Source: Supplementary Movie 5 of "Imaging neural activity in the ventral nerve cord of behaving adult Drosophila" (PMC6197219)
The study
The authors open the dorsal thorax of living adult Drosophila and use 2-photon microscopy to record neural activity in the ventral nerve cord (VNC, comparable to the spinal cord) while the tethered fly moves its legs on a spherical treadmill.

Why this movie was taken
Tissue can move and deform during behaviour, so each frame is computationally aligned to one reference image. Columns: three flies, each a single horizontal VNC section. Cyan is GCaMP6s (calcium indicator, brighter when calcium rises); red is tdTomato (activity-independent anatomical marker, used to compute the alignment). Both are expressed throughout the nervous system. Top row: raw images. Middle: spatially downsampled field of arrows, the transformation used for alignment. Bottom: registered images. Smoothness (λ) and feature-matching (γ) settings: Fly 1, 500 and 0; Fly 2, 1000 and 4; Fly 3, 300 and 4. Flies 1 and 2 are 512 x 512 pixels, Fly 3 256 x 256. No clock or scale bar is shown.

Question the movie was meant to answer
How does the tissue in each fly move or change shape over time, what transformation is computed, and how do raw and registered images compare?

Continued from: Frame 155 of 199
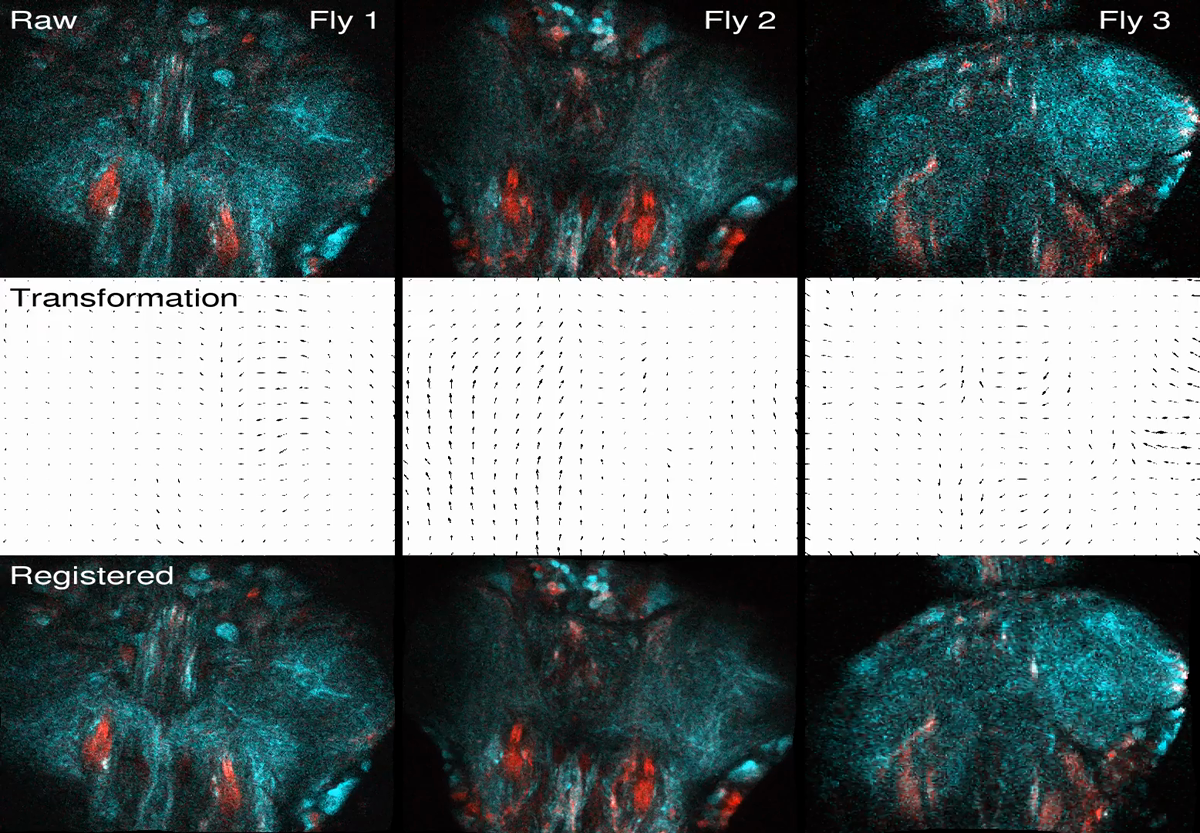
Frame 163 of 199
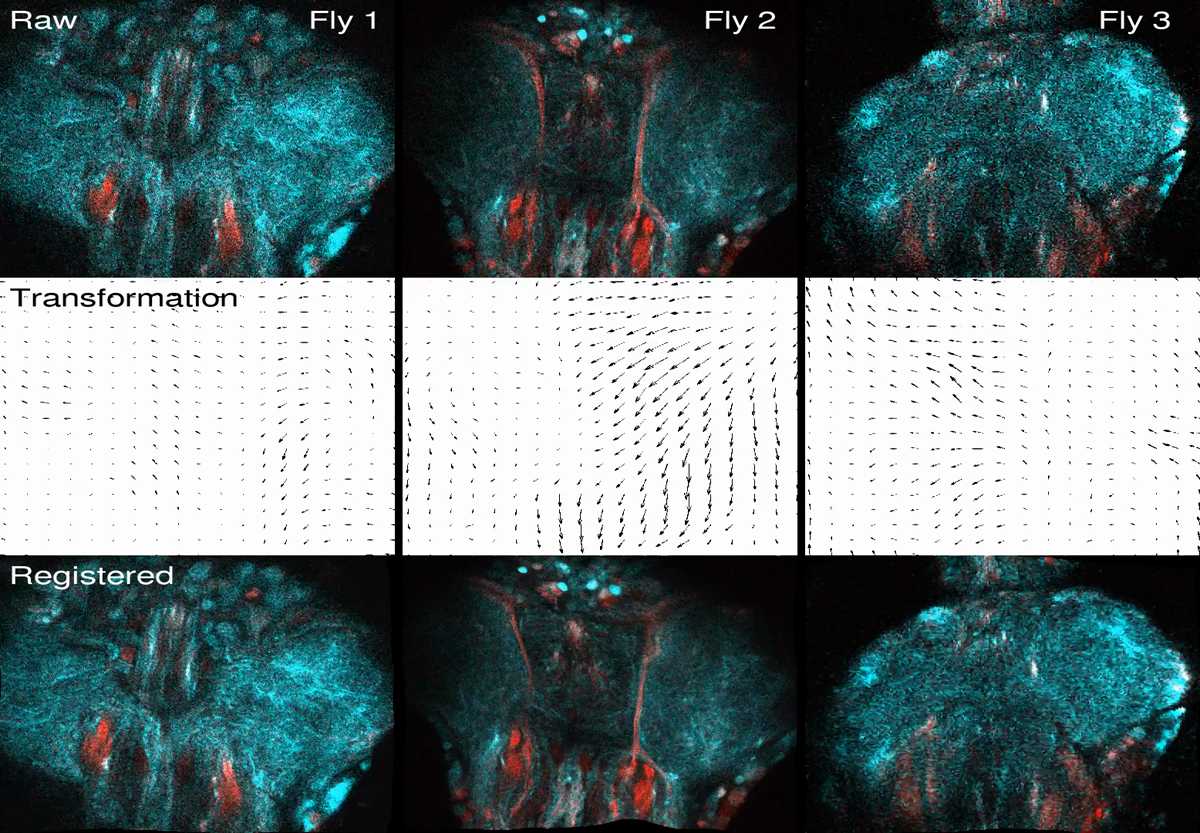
Fly 1's motor circuits build from a tentative rise into a full bout. GCaMP6s first slips back as the cord nears rest, then climbs around the midline and in the favoured lateral neuropil. The strongest rise coincides with bending along the body axis, which is held for four frames; the bend then relaxes within a frame while calcium stays high in fine neurites on both sides. The companion recording (Supplementary Movie 2) shows a few steps and then forelegs stretched forward and rubbing during the axial bend, so foreleg circuits may be among those recruited. The lateral soma loses its small neighbours during the bend and regains them afterwards, so the plane shifts too.

Fly 2's cord jumps in depth several times while its neuropil stays bright: the longitudinal tdTomato fibres appear within a frame, vanish, and return as bending switches sides and lateral somata dim. One fibre is sharp in a frame with little correction, confirming that it reports depth rather than in-plane bending.

Fly 3's favoured neuropil reaches a peak as the cord makes its strongest sideways bend. Activity then shows on both sides and dims while the cord is still bent, so displacement alone does not raise GCaMP6s. Signal rebuilds on the favoured side, then on both; the oblique tdTomato branch is lost for much of this, so depth may contribute.

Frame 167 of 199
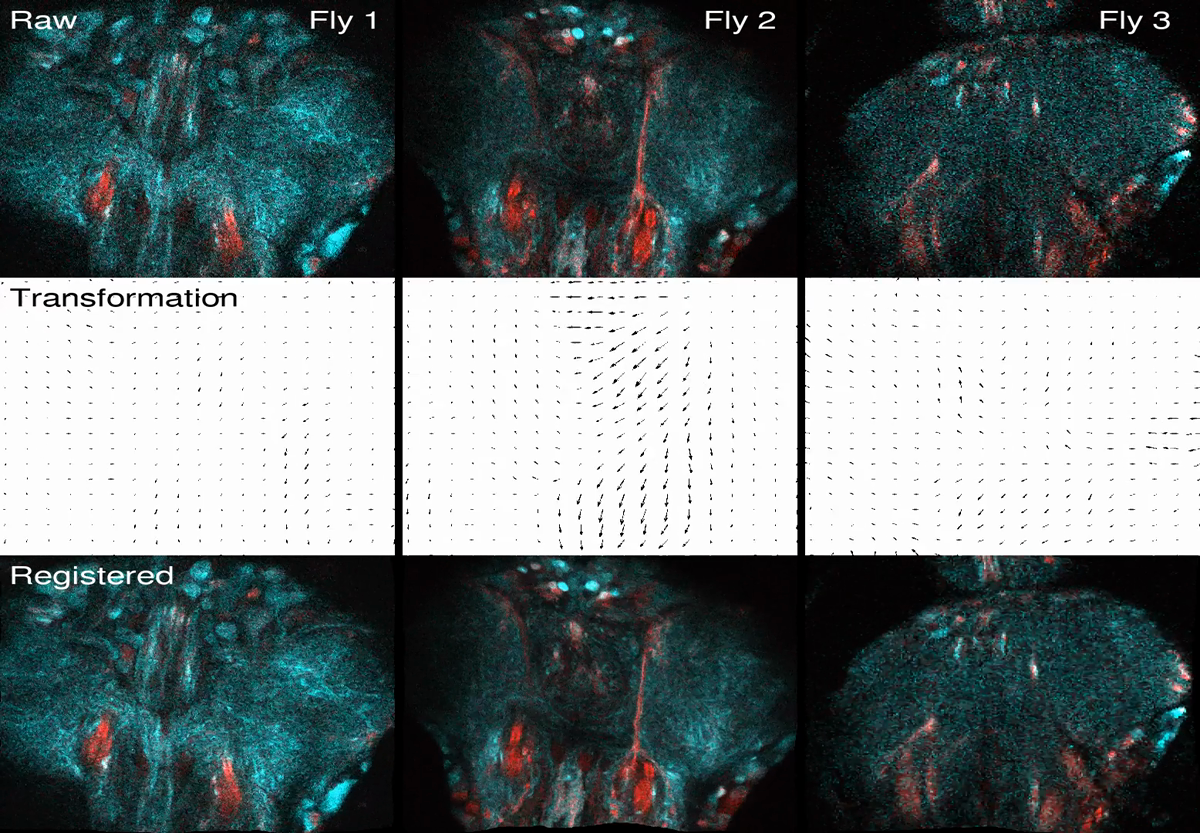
Fly 3's motor circuits end their bout, and the fade outlasts the mechanical push. GCaMP6s is already slipping when bending strengthens and shifts toward the favoured side. The cord then springs back within one frame as the signal drops steeply. Over the next frames the cord barely moves, yet the remaining lateral patches keep fading to an evenly dim neuropil, as expected from calcium clearance and slow GCaMP6s decay. The oblique tdTomato branch lengthens as the cord settles, so a depth change may add to the steep part of the fall.

Fly 2's paired longitudinal tdTomato fibres leave the plane one after the other. One fades as bending eases, the second vanishes a frame later, and then mainly the second returns with one-sided bending. Unequal loss suggests that the cord rolls about its long axis as well as changing depth, unless the fibres simply lie at different levels. Neuropil GCaMP6s stays high throughout.

Fly 1's neuropil dims, but the fade stalls for two frames during a brief bend and resumes when the cord nears rest. The companion recording (Supplementary Movie 2) shows the fly stepping during the stall, so weak renewed activity probably topped up the calcium without restarting a full bout.

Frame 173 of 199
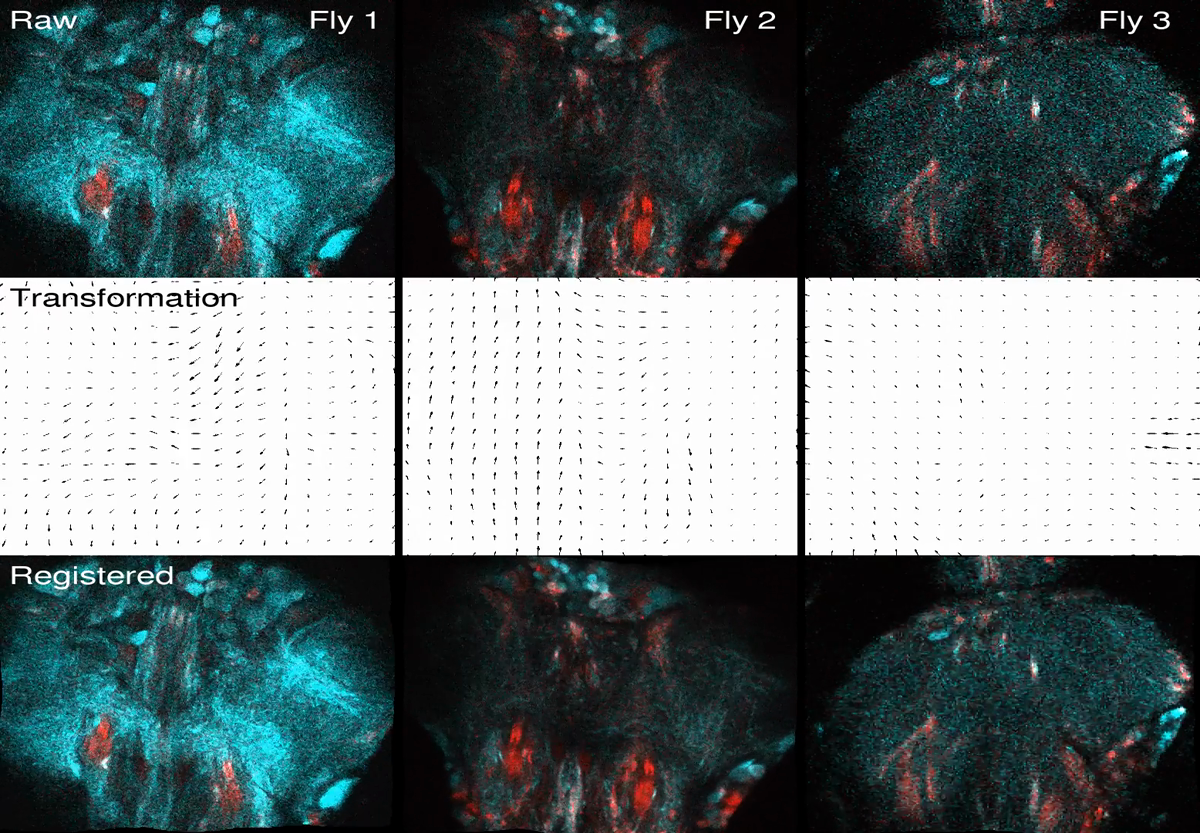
Fly 1's motor circuits start a new bout before the last has cleared. Bending along the body axis appears while neuropil GCaMP6s is still at an intermediate level, as the companion recording (Supplementary Movie 2) shows the fly stepping again after a pause. Calcium then lights the favoured lateral neuropil and climbs almost steadily, spreading around the posterior tdTomato tracts and to both sides. The bending meanwhile eases, returns more strongly and changes direction as the fly walks on. Slow GCaMP6s would sum successive bursts of firing into one rise. Small profiles beside the lateral soma vanish at the strong bends, so each push also shifts depth; the tdTomato tracts do not brighten to match, supporting real recruitment.

Fly 2's circuits go quiet. The remaining longitudinal tdTomato fibre vanishes within one frame as bending switches sides, and the cord settles into a held distortion with an unchanging tdTomato pattern. In that steady plane neuropil GCaMP6s decays smoothly on both sides, with a time constant of about three frames, as it does in Fly 1, so the fall reflects ending activity rather than drift in depth.

Fly 3's neuropil stays at rest, and its GCaMP6s-bright anterior soma becomes gradually clearer over several frames as the cord settles toward its resting plane.

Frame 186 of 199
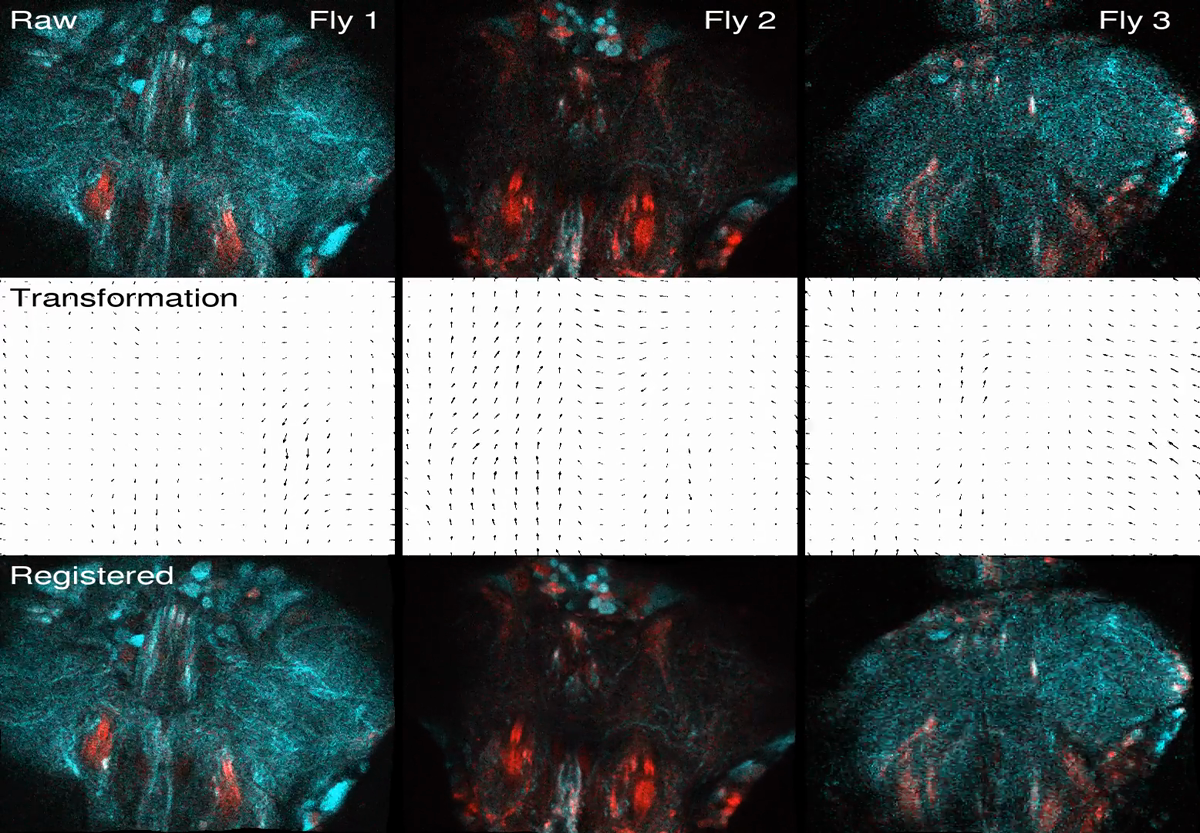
Fly 1's motor circuits reach their strongest activity so far and then shut off. GCaMP6s stays high through several changes of bending while, in the companion recording (Supplementary Movie 2), the fly keeps walking and turning. The fly then stops and rubs its forelegs, the cord is pushed hardest along the body axis, and the favoured lateral neuropil becomes brighter than in any earlier bout. The bright, localised bundle gives way to a more even glow, so the set of active neurites has probably changed with the movement, although blurred midline fibres show that the plane shifted too. The bend then collapses within a frame, and as the legs fall still GCaMP6s fades over several frames, leaving fine transverse fibres. Mechanical relaxation is again faster than calcium clearance.

Fly 3's neuropil leaves its long rest with a faint rise on both sides; a frame later GCaMP6s rises mainly on one side as a broad shift begins. The anterior soma, bright throughout the rest, and the oblique tdTomato branch are both still in view, supporting recruitment.

Fly 2's cord holds its distortion while the neuropil decays to its floor and stays there in an unchanging plane, without visible new recruitment.

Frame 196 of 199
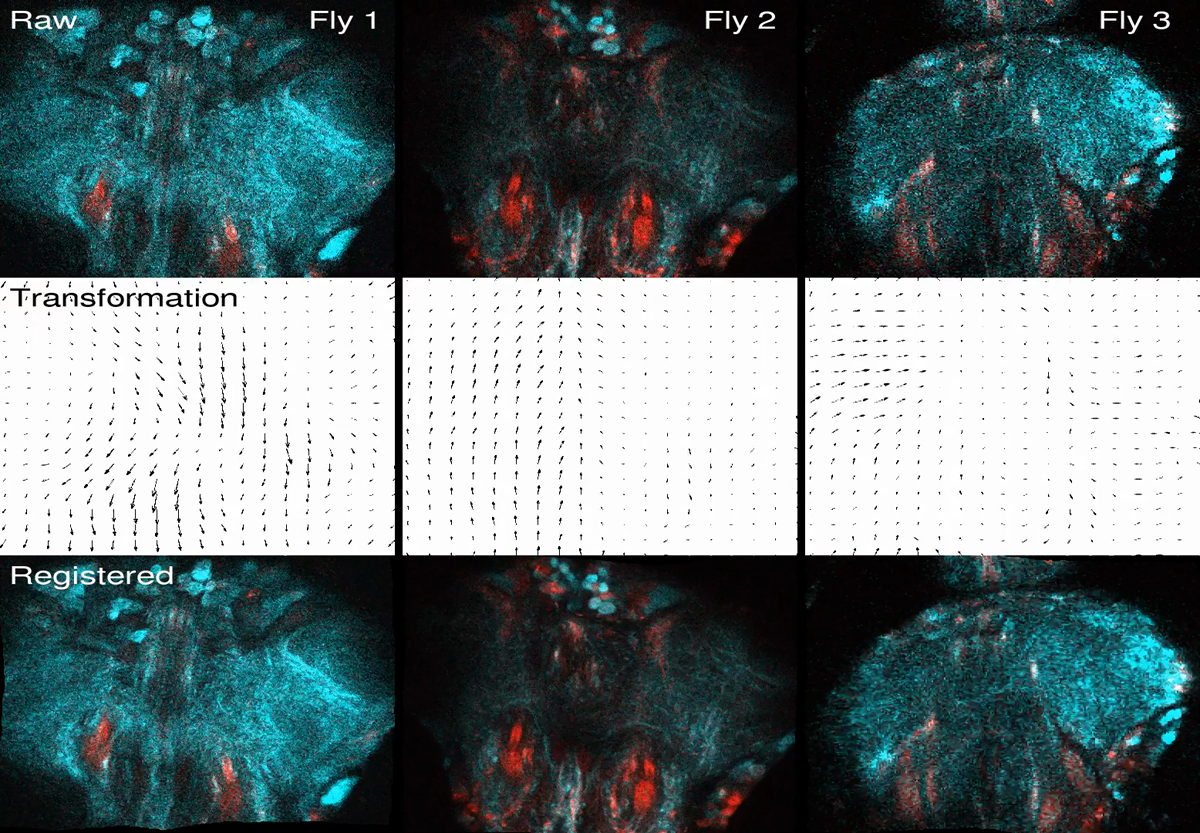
Fly 1's motor circuits start another bout after one last dip, and calcium rises with little bending. A small sideways bend passes over the dimmed neuropil; GCaMP6s then lights the favoured oblique bundle and spreads around the posterior tracts and to both sides with only local correction. It peaks as strong bending along the body axis arrives for one frame. Calcium outlasts that bend, dips as the cord nears rest, then rebounds when axial bending returns. The early rise is probably true recruitment. Midline fibres blur in both axial bends, so part of the later signal may reflect the plane.

Fly 3's neuropil activity spreads to both sides, dims while the cord is bent sideways, falls further as the cord relaxes, then rebuilds in the lateral neuropil. The oblique tdTomato branch shortens during the decline and is visible at both bright phases, supporting repeated recruitment, perhaps of leg circuits.

Fly 2's long dim spell ends. A longitudinal tdTomato fibre is faintly visible for a frame, then GCaMP6s climbs steadily on both sides, around the tracts and in lateral fibres, to about twice its floor. The tdTomato pattern stays close to its resting form and bending keeps its one-sided shape, so renewed activity, not a new depth, explains most of the rise.

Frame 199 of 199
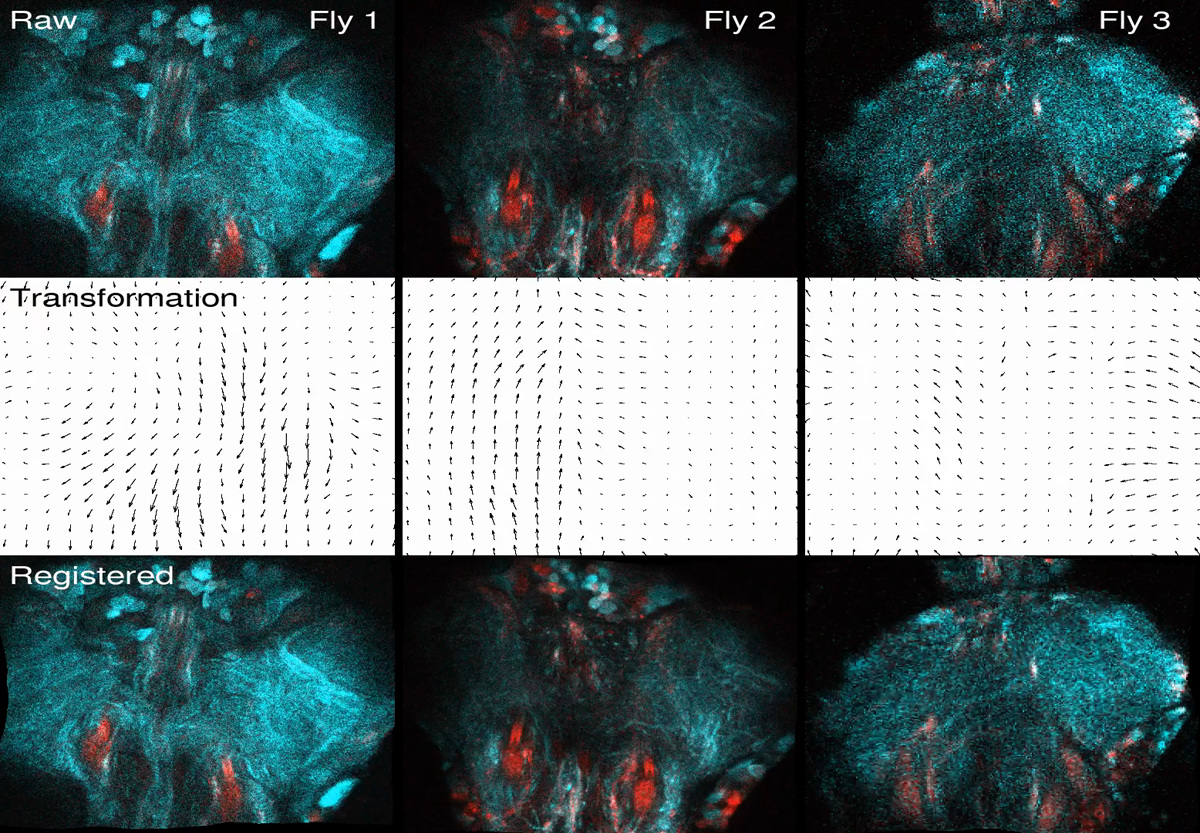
Fly 1's motor circuits stay recruited while the push on the cord relaxes and returns. Bending shrinks over two frames, yet GCaMP6s strengthens slightly in the favoured lateral neuropil and around the posterior tracts. It stays high on both sides when strong bending along the body axis resumes. Because the signal holds as the cord nears its reference shape, it probably includes true recruitment, with slow GCaMP6s decay bridging successive movements.

Fly 3's activity changes pattern rather than ending. The bright lateral patches weaken first on the favoured side, then vanish from the other as bending changes direction, while the favoured neuropil remains diffusely bright, well above its resting level. The oblique tdTomato branch fades in the last frames, so tilt or depth motion could hasten the patches' loss alongside calcium clearance.

Fly 2's circuits keep building their new bout: GCaMP6s climbs further on both sides of the neuropil and in fine lateral fibres, while the cord's one-sided bend deepens. The tdTomato pattern changes little, so continued recruitment is the simplest reading, with small changes in the anterior somata leaving room for a slight depth contribution.

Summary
The ventral nerve cord combines leg sensory input with descending commands and drives leg motor neurons, but it is soft and sits among moving muscles and gut; other groups remove the gut to steady it (PMC7752136). Times are frame numbers. All three cords began near their references (frame 1). Fly 1's neuropil cycled through calcium bouts and lulls, with main GCaMP6s peaks near frames 32, 40, 70, 79, 88, 95, 111, 131–136, 162 and 183, the highest, and it was high again at 192–199. The signal was strongest around one oblique bundle, and tdTomato did not brighten to match. Bending relaxed within a frame or so, while calcium decayed with a time constant of about three frames. Supplementary Movie 2 shows the same recording of Fly 1 from about frame 64 to 187, at about one frame per second: its bouts accompany walking, turning or foreleg rubbing, and its lulls stillness. Fly 2 also alternated between activity and quiet (quiet near 20–27, 84–91, 97–116, 146–150 and 174–193), with decays like Fly 1's in a steady plane. Fly 3 gave brief pulses before frame 60 and repeated, often one-sided bouts after about 82.

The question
Fly 1's cord bends locally and briefly, most strongly along the body axis (frames 111, 133–136, 182–184, 199). Fly 2's distorts unevenly, switching sides when active (66, 163) and holding a one-sided distortion when quiet (100–116, 174–193). Fly 3's goes from near rest, with a weak shift near 20–26, to uneven bending (108–112, 145, 157). Arrow direction and length vary across each cord, so the transformation is a local warp, not a rigid shift. Registration keeps the tdTomato tracts close to their frame 1 positions, while GCaMP6s changes remain. It cannot restore structures that change plane, such as Fly 2's longitudinal fibres (163) and, for several frames, Fly 3's oblique branch (141–143). Without a scale, displacement cannot be measured, and different λ and γ settings limit comparison between flies.

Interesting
First, the kind of movement seems to shape the bend. In Fly 1 the cord bends hardest along its axis when the companion recording shows rubbing forelegs, and less on average during walking, though some walking frames bend strongly too (171). Calcium and bending keep no fixed order: calcium led near 154 in Fly 1 and 139 in Fly 3, whereas both began together near 125. Confidence is moderate for the foreleg link and low for cause, given slow frames and slow GCaMP6s. Faster imaging with passive foreleg movement would test it.

Second, activity favours one side in Fly 1 and often in Fly 3, and in Fly 1 the favoured side tends to brighten up to a frame earlier. This could reflect asymmetric leg use, or a tilted section that samples different neurites. Confidence is high that the asymmetry is present and low on its cause. Volumetric imaging with tracking of all legs would separate these.

Third, Fly 2's longitudinal tdTomato fibres come and go, sometimes separately (163–167), and the clear jumps occur while GCaMP6s is raised, never in its quiet spells. Depth motion is therefore probably driven by the same movements as the activity, with perhaps some roll. Confidence is high for depth change, moderate for the link to activity and low for roll. Fast volumetric tdTomato imaging alongside gut and leg recording would test it.

